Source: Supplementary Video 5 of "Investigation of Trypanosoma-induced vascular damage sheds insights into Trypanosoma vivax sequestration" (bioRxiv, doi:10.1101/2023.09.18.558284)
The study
The authors infect C57BL/6J mice with Trypanosoma brucei, T. congolense or T. vivax, and compare vascular permeability, haemorrhages, endothelial adhesion molecules and parasite behaviour in the vessels of several organs, largely by intravital microscopy.

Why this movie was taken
It is one of five showing T. vivax (strain Y486) inside vessels of live, anaesthetised mice. This is a close-up in the heart vasculature, with blood flowing. Mice were injected intravenously with Hoechst 33342 (labels DNA) and 70 kDa FITC-Dextran, which fills the blood plasma; cells that exclude it appear darker, so the parasite body and flagellum are seen by contrast. The movie is a single greyscale panel; which channel is shown is not stated, but it is probably FITC-Dextran. Spinning disc confocal, 5 frames per second, 20 frames (about 4 s). No scale bar or clock; day of infection not given.

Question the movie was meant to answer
How do the parasite's body and flagellum behave inside a heart vessel under blood flow, and what happens to its position over time?

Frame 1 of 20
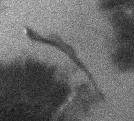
A single Trypanosoma vivax lies extended in the plasma of a heart vessel, its body excluding the dextran and so standing out dark. The larger dark areas flanking the lumen are probably vessel wall and heart muscle, and the narrow plasma-filled cleft beside the parasite's thin end may be a small branch. Individual red cells are not resolved, perhaps because flow blurs them during the exposure.

In African trypanosomes the flagellum emerges near the posterior end, runs along the body firmly attached to it and continues past the anterior end. In T. vivax swimming forward, waves start at the flagellar tip, bend the whole cell and pull it flagellum-first (PMC4752354). Here the cell is thick and blunt at one end and tapers to a fine thread at the other, so the thread is probably the anterior flagellum, perhaps with the thinnest front of the body. The small bright spot at the blunt end could be dextran near the flagellar pocket or an optical edge effect.

The body holds a gentle arc, with a faint fringe midway that may be the attached flagellum standing out from the body's side. The thread reaches toward tissue near the cleft, but one optical plane cannot show attachment. The test is whether the parasite drifts with blood, swims, or beats while one part stays put.

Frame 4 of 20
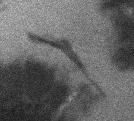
The parasite is beating but going nowhere. Over about 0.6 s its body flexes from a smooth arc into a sharper mid-body bend, relaxes, then bends again, while its fine anterior end keeps returning to nearly the same spot near the cleft. The blunt posterior end swings toward the nearer wall. Since the cleft and walls do not shift, this is the cell's own movement or the push of blood, not heart motion.

A free cell in moving blood should be swept along, so something probably holds the flagellum, perhaps adhesion to endothelium; slow local flow or swimming against it remains possible. The fringe on the outer side of the bend rises and flattens, as it would if the attached flagellum swung in and out of profile as it drags the body with it. T. vivax filmed at high speed beats 14 to 29 times per second (PMC4752354), so frames 0.2 s apart skip several beats and cannot give wave direction or rate. The posterior bright spot follows the tip, then vanishes as the tip thins, perhaps tilting out of focus.

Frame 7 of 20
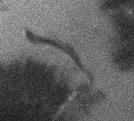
The parasite keeps beating in place, and the bending now shows most clearly in its anterior flagellum. The flagellum stays nearly straight at first, then within about 0.2 s curves into a hook toward the tissue beside the cleft. At that frame a fainter stretch can be followed from the hook out to the same end spot as before; one frame later only the hook is clear. Meanwhile the sharp mid-body bend relaxes into a smooth arc and the posterior tip tilts slightly away from the nearer wall, its bright spot reappearing, but the cell makes no net progress.

The fringe on the outer side of the body first appears nearer the posterior end, then flattens and lies farther forward. The attached flagellum coming into profile at different places could produce this, but sampling is too slow to tell one wave from the next.

The dark patch where the flagellum had ended stays as dark at frame 7 as before. It is probably the flagellum's end, still at its spot while the stretch between lies out of focus, although underlying tissue could add to it. That favours a hold near the tip, though attachment itself is not visible.

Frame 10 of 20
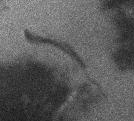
The parasite's flagellum now looks held near its far tip while the rest of the cell beats. At frame 8 the flagellum comes into view as a fine thread that bends in an S and continues past the cleft, ending where the isolated dark patch lay at frame 7. It fades and hooks again at frame 9, then at frame 10 arches over the dim, rounded tissue to end at almost the same place. The frame 7 hook was therefore probably only the in-focus part of a longer flagellum, and the patch its tip, which strengthens the case for an anchor there.

The S-bend also suggests that dynein-driven beating shapes the flagellum, since drag from flow alone would tend to pull a tethered cell straight. The posterior end swings toward the nearer wall by frame 9 and back by frame 10, with little net displacement. The tip may be adhering to endothelium or simply caught there; no contact or adhesion molecule is visible.

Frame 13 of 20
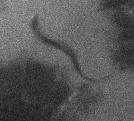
The parasite's flagellum leaves the spot where it had ended, yet the cell stays, which weakens my case for a tip anchor as the only hold. At frame 10 the flagellum still ended there. At frame 11 the dark patch at that spot is largely gone and a short piece of flagellum lies nearer the lumen, already turned away. By frame 12 the flagellum dips toward the rounded tissue and curves back into the lumen, and at frame 13 it holds a similar but longer curve. If the tip was held, it has let go; alternatively an end that only rested there was swung off by a beat.

The tapering front of the body then shifts by about one body width toward the nearer wall between frames 11 and 12, while the mid-body moves less, so the front does not look like the fixed part either.

The posterior end swings away from the nearer wall within 0.2 s, in the same frame as the flagellum comes away, turning the arc into an S that persists through frame 13. Opposite bends along one cell suit dynein-driven waves better than passive trailing in flow. The lasting S could be a slower phase, or fast beats sampled at similar moments. The body stays broad at its anterior bend, where the attached flagellum may be turned outward.

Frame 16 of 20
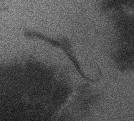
The parasite's flagellum now appears to turn back on itself, so its far part is probably free in the lumen and a present hold at the tip looks unlikely. It keeps a shallow curve into the lumen at frame 14, tightens to a hook at frame 15, and at frame 16 a faint thread rises from the hook back alongside the body. The tapering front of the body shifts only slightly beside the rounded tissue, but so does the mid-body, so neither stands out as the point of attachment.

The posterior end swings toward the nearer wall within 0.2 s, weakening the S-bend; its tip tilts back at frame 15, then the rear body flattens. At frame 16 a broad fringe stands out on the outer side of the mid-body bend, probably the attached flagellum and the body edge it pulls outward, seen in profile. Dynein-driven bending thus continues without net progress, although drag from flow may add to it.

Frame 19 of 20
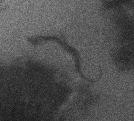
The parasite keeps beating with little net movement, and its flagellum now bends into a rounded loop that can be followed from the tapering body back into the lumen. This supports reading the faint thread at frame 16 as distal flagellum and makes a fixed tip still less likely. The loop changes size rather than vanishing: it is tight at frame 17, opens wider at frame 18 with its far part faint, and closes again at frame 19.

The rear body, nearly straight at frame 16, arches so that the posterior end dips toward the nearer wall through frame 18, then partly straightens. The outer bend lies farther forward at frame 19, but at this sampling it could belong to a different dynein-driven wave. The posterior end also broadens at frames 17 and 18, so the cell may be twisting as it bends.

The tapering front shifts back and forth beside the rounded tissue about as much as the mid-body does; only the posterior end clearly moves more. The shape changes therefore point to no single anchor. Local adhesion or trapping remains plausible, as does swimming against weak flow.

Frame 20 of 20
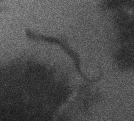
The parasite ends the movie still beating and still in place. Within 0.2 s its posterior end swings away from the nearer wall and the rear bend of frame 19 opens, leaving one smooth arc. The posterior end also narrows again, which fits the cell twisting as it bends, though a tilt through the focal plane would look similar. The flagellum still curves back into the lumen along nearly the same path, with no sign of returning to the spot where it ended during the first 1.8 s.

Over about 4 s, then, beating repeatedly reshapes the cell without carrying it away: the middle of the body ends within about a body width of where it began. It stayed both while the flagellum's end kept to one spot and after it left, so that spot cannot be the only thing keeping the cell here. If blood is flowing as stated, another hold is needed, but no part of the cell is clearly fixed throughout. Slow local flow is the main alternative: tumbling T. vivax in mouse blood films also beat for seconds without leaving a small area (PMC4752354). Endothelial adhesion, trapping and swimming against slow flow all remain possible.

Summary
A single *T. vivax* beats inside a heart vessel for about 3.8 s without being carried away. In trypanosomes generally, dynein bends the flagellum, which is attached along the body and bends it too; here the cell repeatedly changes shape in a way that fits this. From 0 to 1.8 s its flagellum ends at nearly the same spot beside the cleft, although the stretch before it is straight, hooked or S-shaped, and the body bends and relaxes. At 2.0 s the flagellum's end has left that spot and, in the same frame, the posterior end swings away from the nearer wall to make an S, which lasts to 2.4 s. By 2.2 s the flagellum curves into the lumen and the tapering front has shifted about one body width toward the nearer wall. The flagellum then folds back (3.0 s) and forms a loop that opens and closes (3.2 to 3.8 s). The body ends as a smooth arc near its starting position.

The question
The movie answers this partly. It clearly shows a bending body, a posterior end that swings most, a flagellum that goes from extended to looped, and almost no net displacement (frames 1, 10, 11, 13, 19 and 20). The flagellum's end looks held, or at rest, in frames 1 to 10 and is away from that spot in frames 11 to 20, yet the cell stays in both periods. A lasting tip anchor is therefore unlikely, and no other part is clearly fixed: the mid-body moves least and could simply be where the bending swings it least. Contact with endothelium is unresolved, and flow speed and direction cannot be read, so adhesion elsewhere, trapping, slow flow, or tumbling or swimming in slow flow could look alike. *T. vivax* beats 14 to 29 times per second in blood films (PMC4752354), so 5 frames per second cannot give beat rate or wave direction, and 4 s cannot establish long-term retention.

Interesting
1. The flagellum's end keeps to one spot for about 1.8 s, then leaves within 0.2 s as the body changes from an arc to an S. A brief hold that broke would explain this. Confidence is good that the end left, low that it was attached. In *T. congolense*, electron microscopy shows the flagellum closely contacting endothelium (PMC11865532); whether *T. vivax* does the same is not shown here. Fast volumetric imaging with labelled endothelium and flagellum would test it.

2. The plasma signal falls steadily by about 30%, similarly across the lumen, and no cell-sized shadow passes. Fast flow should replace bleached dextran, so exchange may be slow, which would make staying put easier. But the study's pancreas videos with flow blocked show no such dimming over 2 s, so dimming depends on imaging conditions and is not a flow meter; focus or illumination drift could also cause it. Tracer beads or local photobleaching would measure flow.

3. The fringe beside the body changes position and width, and the posterior end broadens at 3.2 to 3.4 s and narrows by 3.8 s, suggesting twisting as well as bending. The fringe is probably the attached flagellum seen in profile; a three-dimensional study of *T. vivax* found it closely bound to the body, without an elastic undulating membrane (PMC4752354). Confidence is moderate for deformation and low for twisting. Imaging a membrane label in three dimensions above 100 volumes per second could separate twisting from tilt.

